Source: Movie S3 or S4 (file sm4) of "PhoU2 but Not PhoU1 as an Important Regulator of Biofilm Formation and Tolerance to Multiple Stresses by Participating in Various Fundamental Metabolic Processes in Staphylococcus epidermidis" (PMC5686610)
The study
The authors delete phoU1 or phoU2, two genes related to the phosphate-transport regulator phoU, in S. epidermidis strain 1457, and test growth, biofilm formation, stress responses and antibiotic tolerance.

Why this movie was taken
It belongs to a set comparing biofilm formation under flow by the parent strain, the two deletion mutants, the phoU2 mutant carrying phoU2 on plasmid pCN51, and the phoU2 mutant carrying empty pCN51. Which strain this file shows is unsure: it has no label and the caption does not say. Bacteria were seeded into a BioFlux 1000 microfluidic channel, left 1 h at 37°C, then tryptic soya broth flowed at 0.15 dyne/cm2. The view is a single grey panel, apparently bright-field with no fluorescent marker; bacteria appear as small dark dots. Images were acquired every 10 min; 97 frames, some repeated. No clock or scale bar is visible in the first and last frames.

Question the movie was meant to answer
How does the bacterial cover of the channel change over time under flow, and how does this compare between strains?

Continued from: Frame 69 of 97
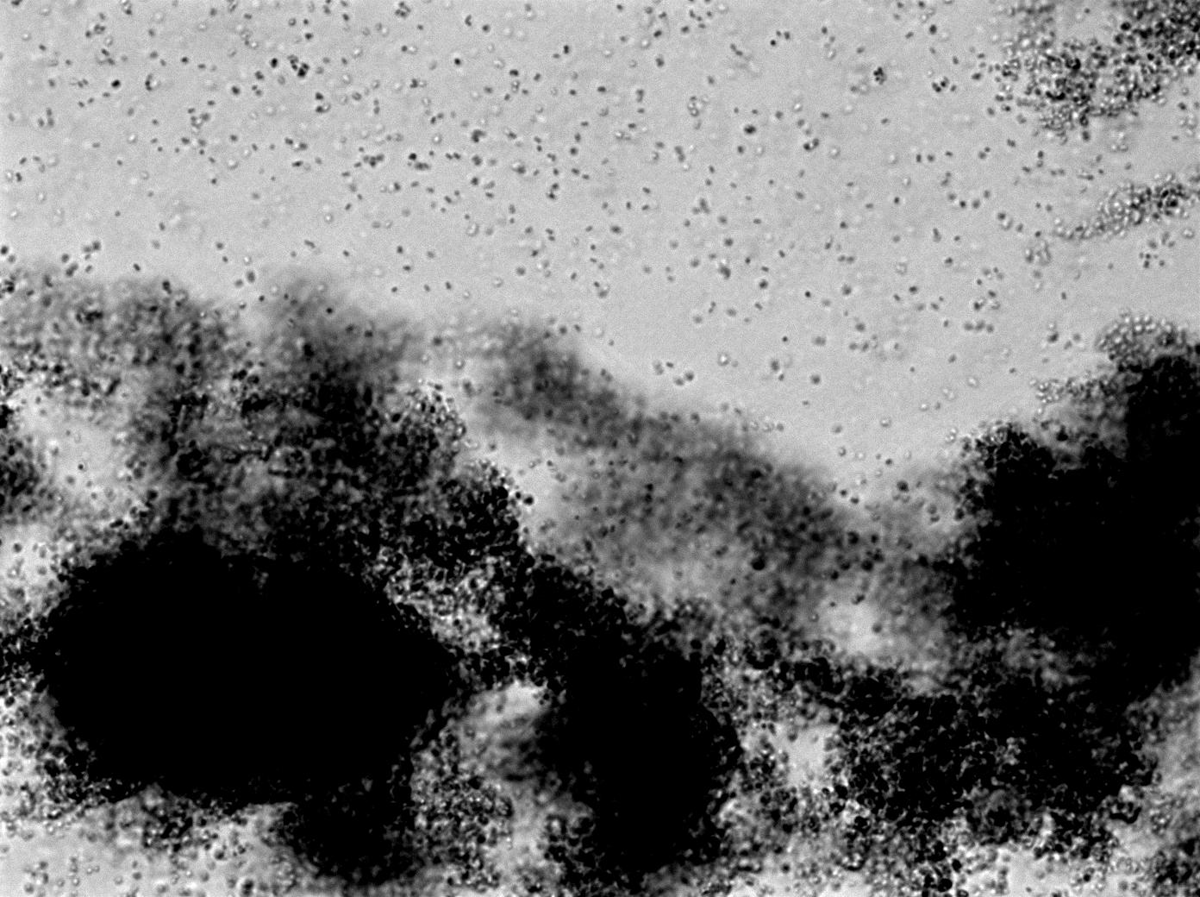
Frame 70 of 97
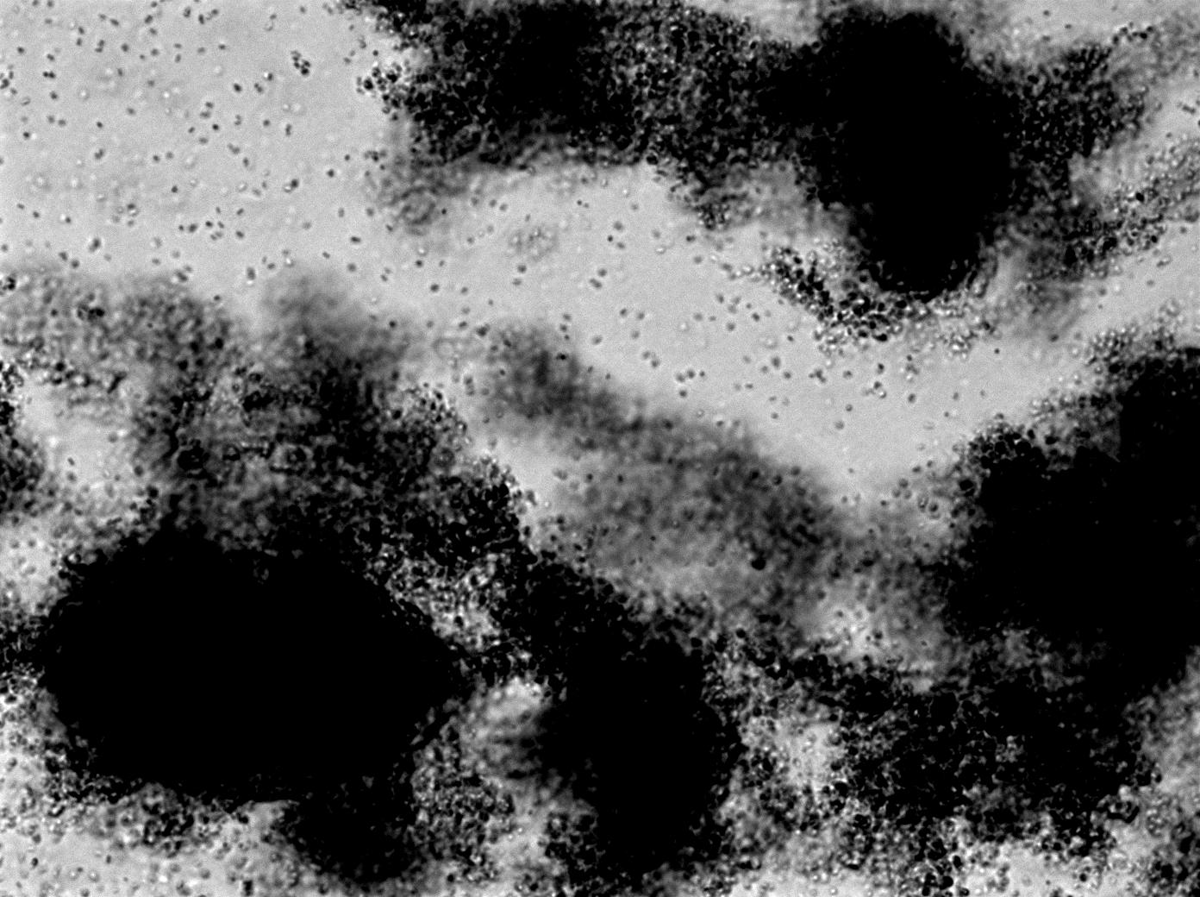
A biofilm piece on the scale of the existing towers has now moved over the floor that stayed open, so cover jumps through transport of ready-made biofilm rather than growth. In one interval, probably about 10 minutes, a mass with an opaque core and looser lobes extends from the upstream edge across more than half of the view. Its cells probably divided upstream and came as one cohesive sheet, with last frame's mesh as its likely leading edge. Sharp cocci at its downstream tip and below its core suggest that parts lie near the floor, while blurred lobes hang in the lumen.

A clear lane still separates it from the older band, which barely changes. The band therefore did not catch it; floor contacts or a tether upstream may be holding it, or it may still be passing. If it stays, capture by existing biofilm is not the only route to cover. Some small groups of cocci in the lane and downstream keep their places, so not every scattered cell is a brief visitor.

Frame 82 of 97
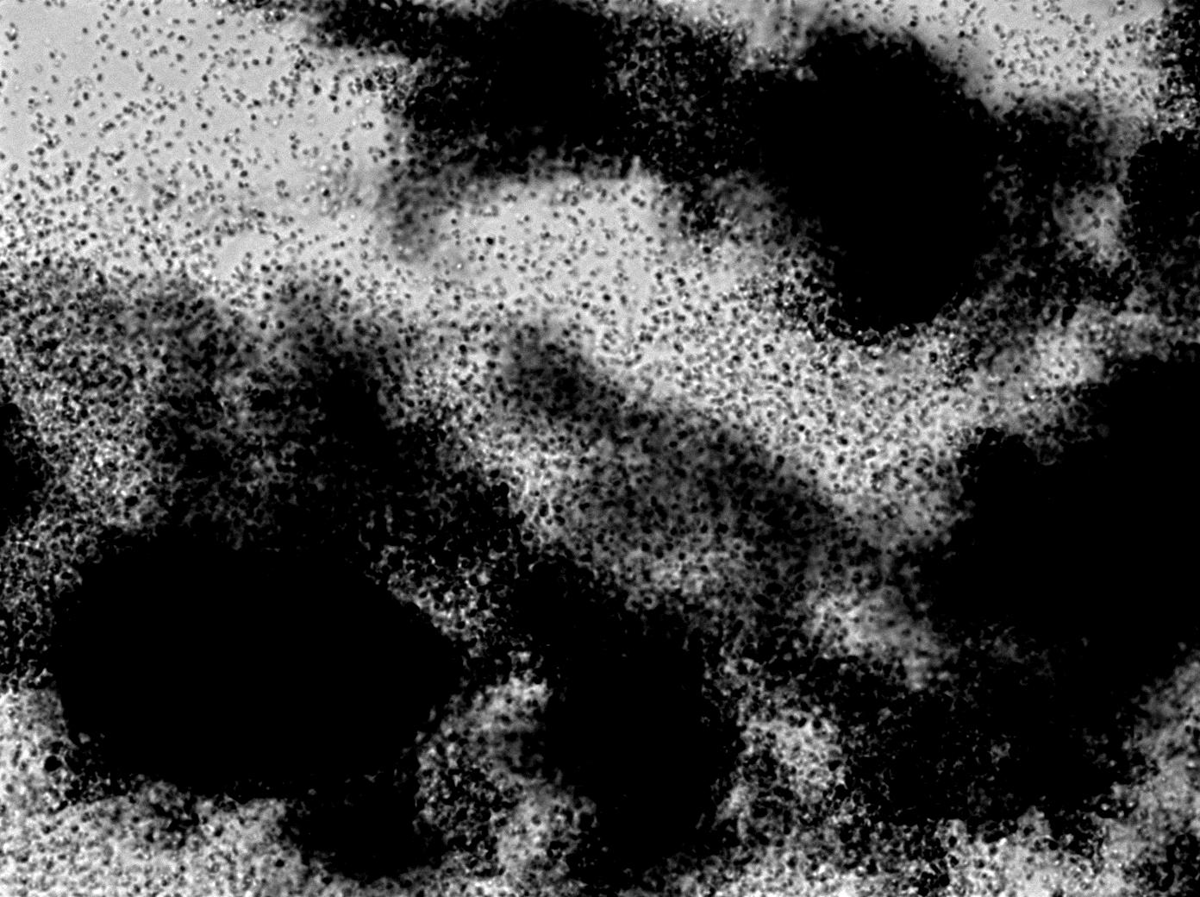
The biofilm has stopped rearranging, and loose cells now fill the spaces between its masses. Early on, the newly arrived mass settles, its core spreads toward the lane, and another piece lodges at the upstream edge. It then holds its outline, so it really stayed, without being caught by the older band: transported biofilm can also hold where the floor was bare.

Next, within about two intervals, probably 20 minutes, the lane goes from dozens of cocci to many hundreds. Division cannot do that, so cells must have been shed from biofilm here or upstream and then settled. They are densest between and beside the masses and sparsest on the open floor downstream, as sheltered, slow flow would produce.

Afterwards both the masses and cell density barely change. Probably local flow has weakened, so cells settle rather than wash out; the biofilm may have partly clogged the channel, or the supplied flow may have fallen. Active dispersal is an alternative source of the cells. Most individual cocci still change places between frames, so this layer is not yet firmly bound biofilm.

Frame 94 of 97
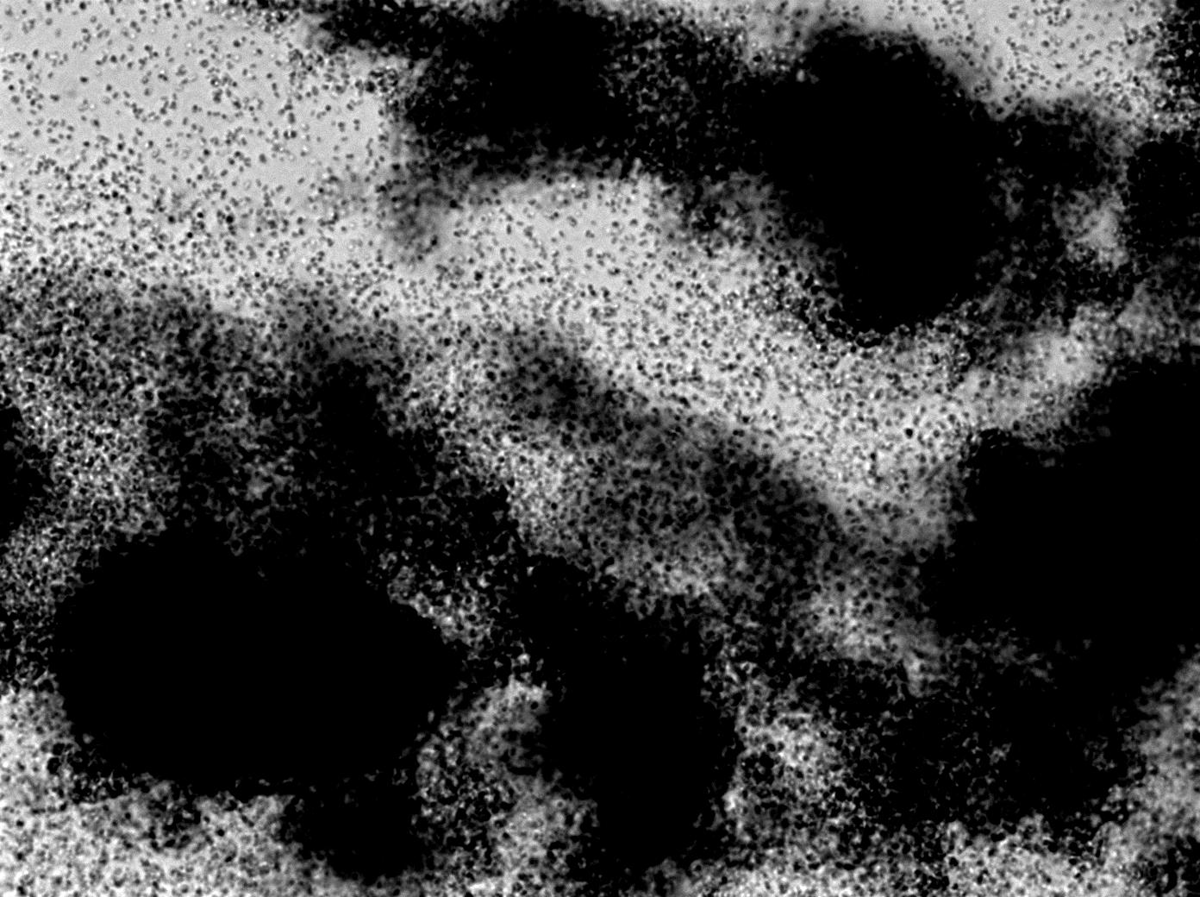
The biofilm is now at a standstill: its masses neither grow outward nor shift, and the loose layer between them becomes only slightly denser, by about a tenth to a fifth. The towers, the late-arriving mass and the veil keep their outlines and even their small notches, and no new aggregate lodges. If frames are about 10 minutes apart, this lasts roughly two hours. The early microcolony doubled in under an hour, so the loose cells should have increased several-fold if they still divided that fast and stayed.

Either division has slowed or loss matches it. Because every mass margin also stays put, slower division is probably part of the answer, perhaps from nutrient or oxygen shortage if flow has weakened. Growth inside the opaque masses would go unseen.

Most individual cocci still change places between and beside the fixed masses, so many remain unbound, jostling or being exchanged. A minority keeps its places, however, and on the open floor and in the lane this share rises slowly, so part of the layer is probably beginning to attach. The floor beyond the masses stays sparser, so the loose layer is not spreading evenly. Without a strain label, this plateau cannot be assigned to a phoU genotype.

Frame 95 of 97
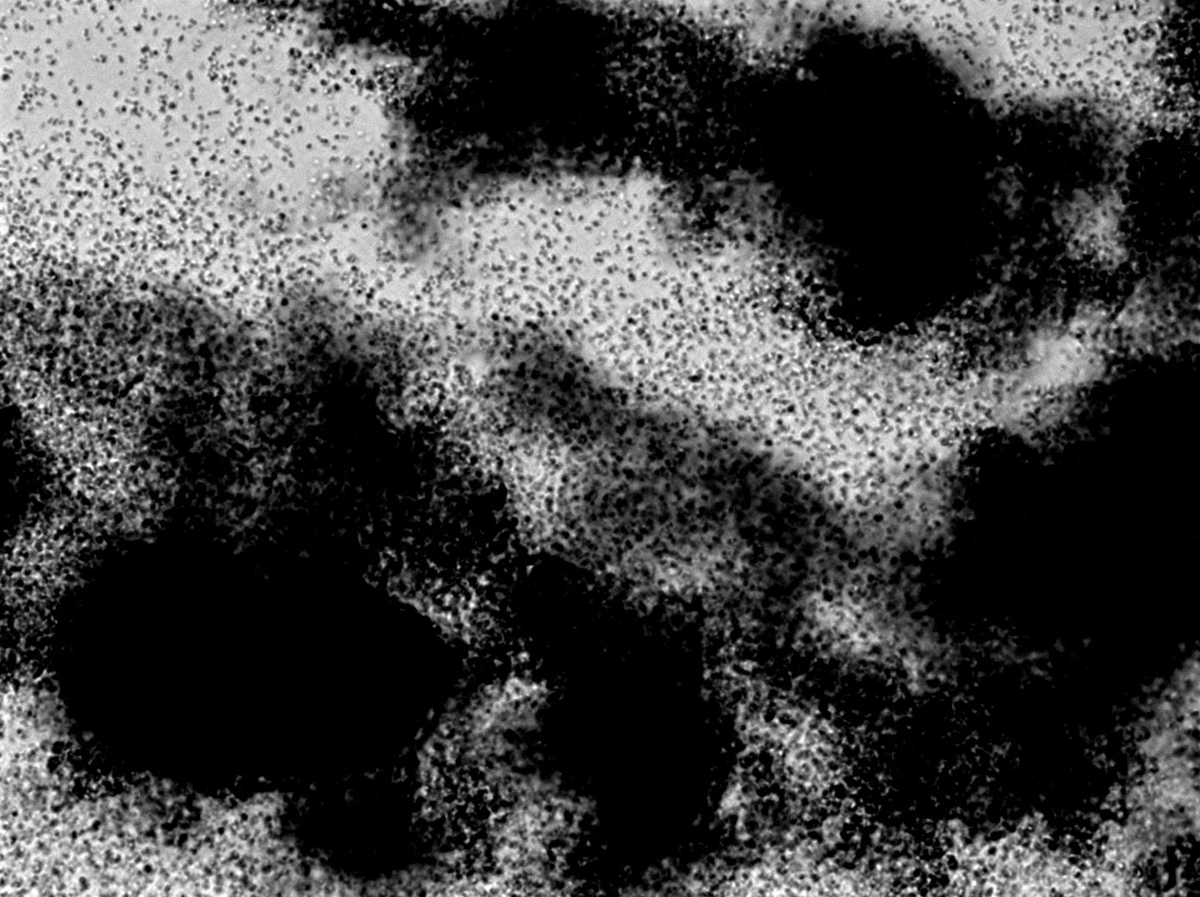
The standstill continues: the towers, the late-arriving mass and the veil all hold their outlines, and no aggregate arrives or leaves. In a single interval, probably about 10 minutes and a fraction of the early doubling time, visible growth would not be expected, so this pair of frames adds little to the case for slowed division.

It does show how mobile the loose cells are. Most of the cocci along the fringe of the veil and on the sparser floor beside it sit in new positions, while their local density and its gradient toward the masses barely change. Gains and losses at each place therefore nearly balance within one interval, through jostling, exchange with the flow, or both; frames this far apart cannot separate these. About a third of the cocci on the open floor do sit where a coccus sat before, roughly twice what chance would give, so a minority is holding on. The cohesive masses and most loose cells remain two populations, the first held by cell-to-cell bonds and the second probably only weakly attached, with only a small part of the loose layer perhaps gaining anchorage.

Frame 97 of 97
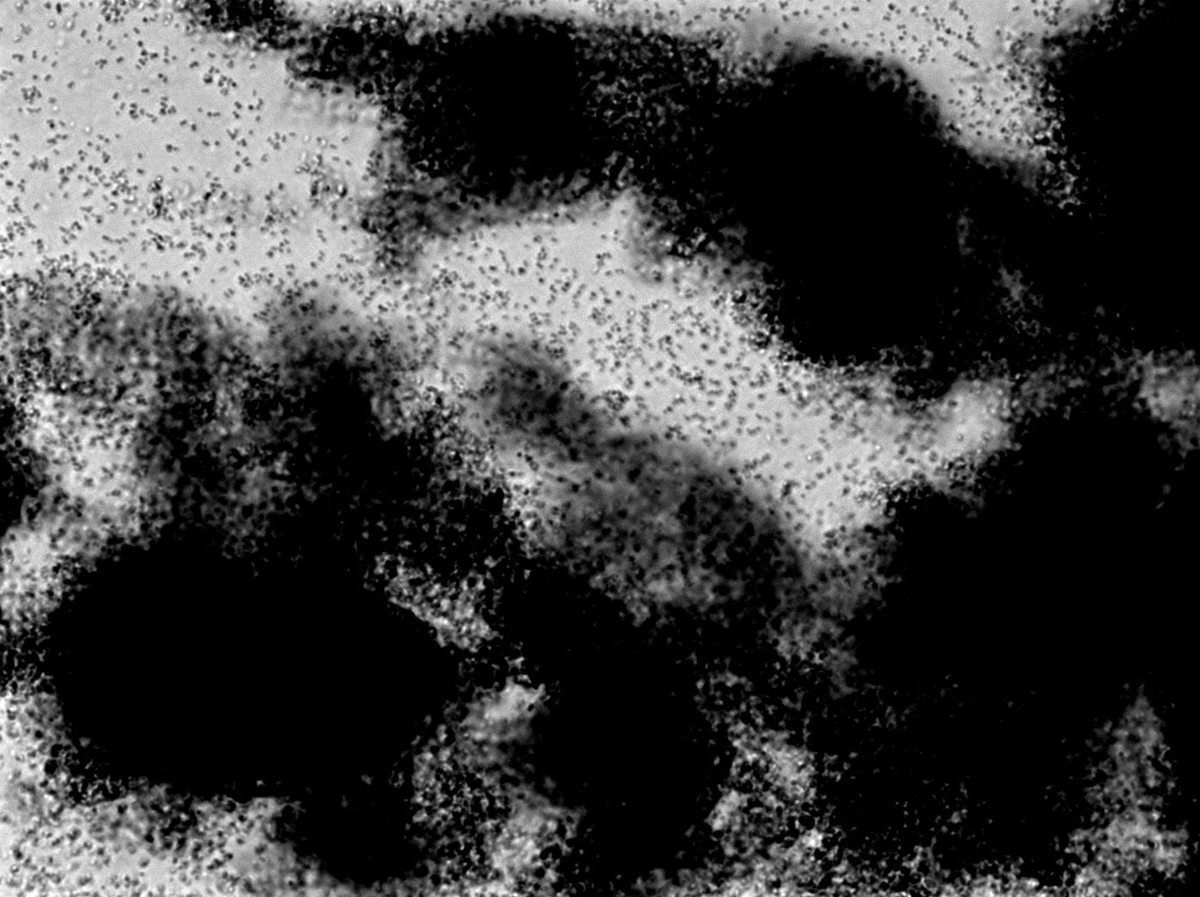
The standstill breaks: loose cells are swept out while the cohesive masses hold together, shift downstream and join. In the first interval the loose cocci across the lane and open floor fall by about a third to a half, leaving singles, pairs and small groups. At the same time the late-arriving mass and the lodged mass push downstream and sideways, a dense mass moves in at the upstream edge, and the gaps among the upstream pieces close, too fast for division alone, so displacement and capture probably did it. The main and second towers hardly move, as firm floor contacts would allow. In the last interval the loose cells barely thin further, but the upstream masses keep sliding and the gaps keep closing.

This pairing suggests that flow strengthened, perhaps because a partial clog gave way or supply recovered; bulk movement elsewhere or a longer gap between images could also contribute. The washout shows that much of the loose layer was unbound. Most of the cocci left on the open floor then keep their places, far more than before, so a part had attached firmly. It also supports weak flow during the standstill, making slower division only one possible reason for it.

The channel ends mostly covered by cohesive, multilayered biofilm built by growth and capture; the file itself carries no strain label.

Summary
*Staphylococcus epidermidis* builds cover by dividing in place, holding its daughters together and catching cells and clumps shed upstream, while shear removes whatever is weakly bound. Times assume 10 min per frame; no two frames of this file repeat, so it spans about 16 h. Fewer than twenty founders were present at the start. By about 4 h (frame 25) most had lost their progeny, but one had made a compact microcolony, doubling in about 45 min, and another held a short row. By 8 h (frame 49) two colonies were thickening among many short-lived single cells. From about 9.5 to 11 h (frames 58–67) strands and captured aggregates joined them into a band. At about 11.5 h (frame 70) a large ready-made mass arrived over the open floor and stayed. Loose cells filled the gaps by about 12 h (frame 74), and the system then stood still until about 15.7 h (frame 95). Near 16 h (frames 96–97) a third to a half of the loose cells washed out while the cohesive masses slid and merged, probably under stronger flow.

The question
The movie shows clearly how cover changes in one channel: almost bare at frame 1, isolated colonies and scattered cells at frame 49, a connected band over roughly half the view at frame 67, and dense cover over about three quarters at frames 82 and 97. The rise is uneven: local growth, then growth plus capture with sudden jumps (frames 58–70), a plateau (75–95) and a late loss of loose cells alongside merging of masses (96–97). Area understates biomass once colonies turn opaque.

The strain comparison is only partly answered, because no file is labelled. In the companion files, sm1 and sm2 nearly fill the channel by about 8–9.5 h and then lose the biofilm in large pieces; sm3 stays sparse, with clumps that come and go. File sm5, in the same image format as this one, never forms comparable masses. If the files follow the order in which the strains are listed, this is the phoU2 mutant carrying phoU2, and sm5 is its empty-vector control. That fits other work, which reports that losing phoU2, but not phoU1, slows growth and reduces biofilm in this species [PMC7326077], but it remains an inference. Chance arrivals from upstream and one field per strain make each file a weak measure of genotype.

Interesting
First, the two largest single-interval jumps in cover (frames 66–67 and 69–70), both too fast for division, supply over a third of the final cover, so transported biofilm matters alongside local growth. I am confident about the transport, less so about its full share. Differently labelled upstream and local cells, imaged every few seconds, would measure it.

Second, early colonies slide and turn as single bodies (frames 25–58), suggesting that cells hold each other more firmly than the floor. A small colony that grew in place for over an hour was still lost whole by frame 60, which fits. I am fairly sure of the movement; the adhesin is a guess. Dispersin B, DNase or protease treatment, and *ica* or *aap* mutants, under stepped shear would test whether PIA, DNA or protein provides the bond.

Third, a dense loose layer appears within about 20 minutes (frames 72–74). Its cocci slowly become less mobile during the standstill, and most of those that survive the washout on the open floor stay fixed from frame 96 to 97. This suggests weakened flow, by clogging or a drop in supply, that let some cells attach. The washout is clear; the cause is only probable, and active dispersal could supply the cells. Tracer beads would show local flow, and live reporters for *agr* and growth would test dispersal and slowed division.

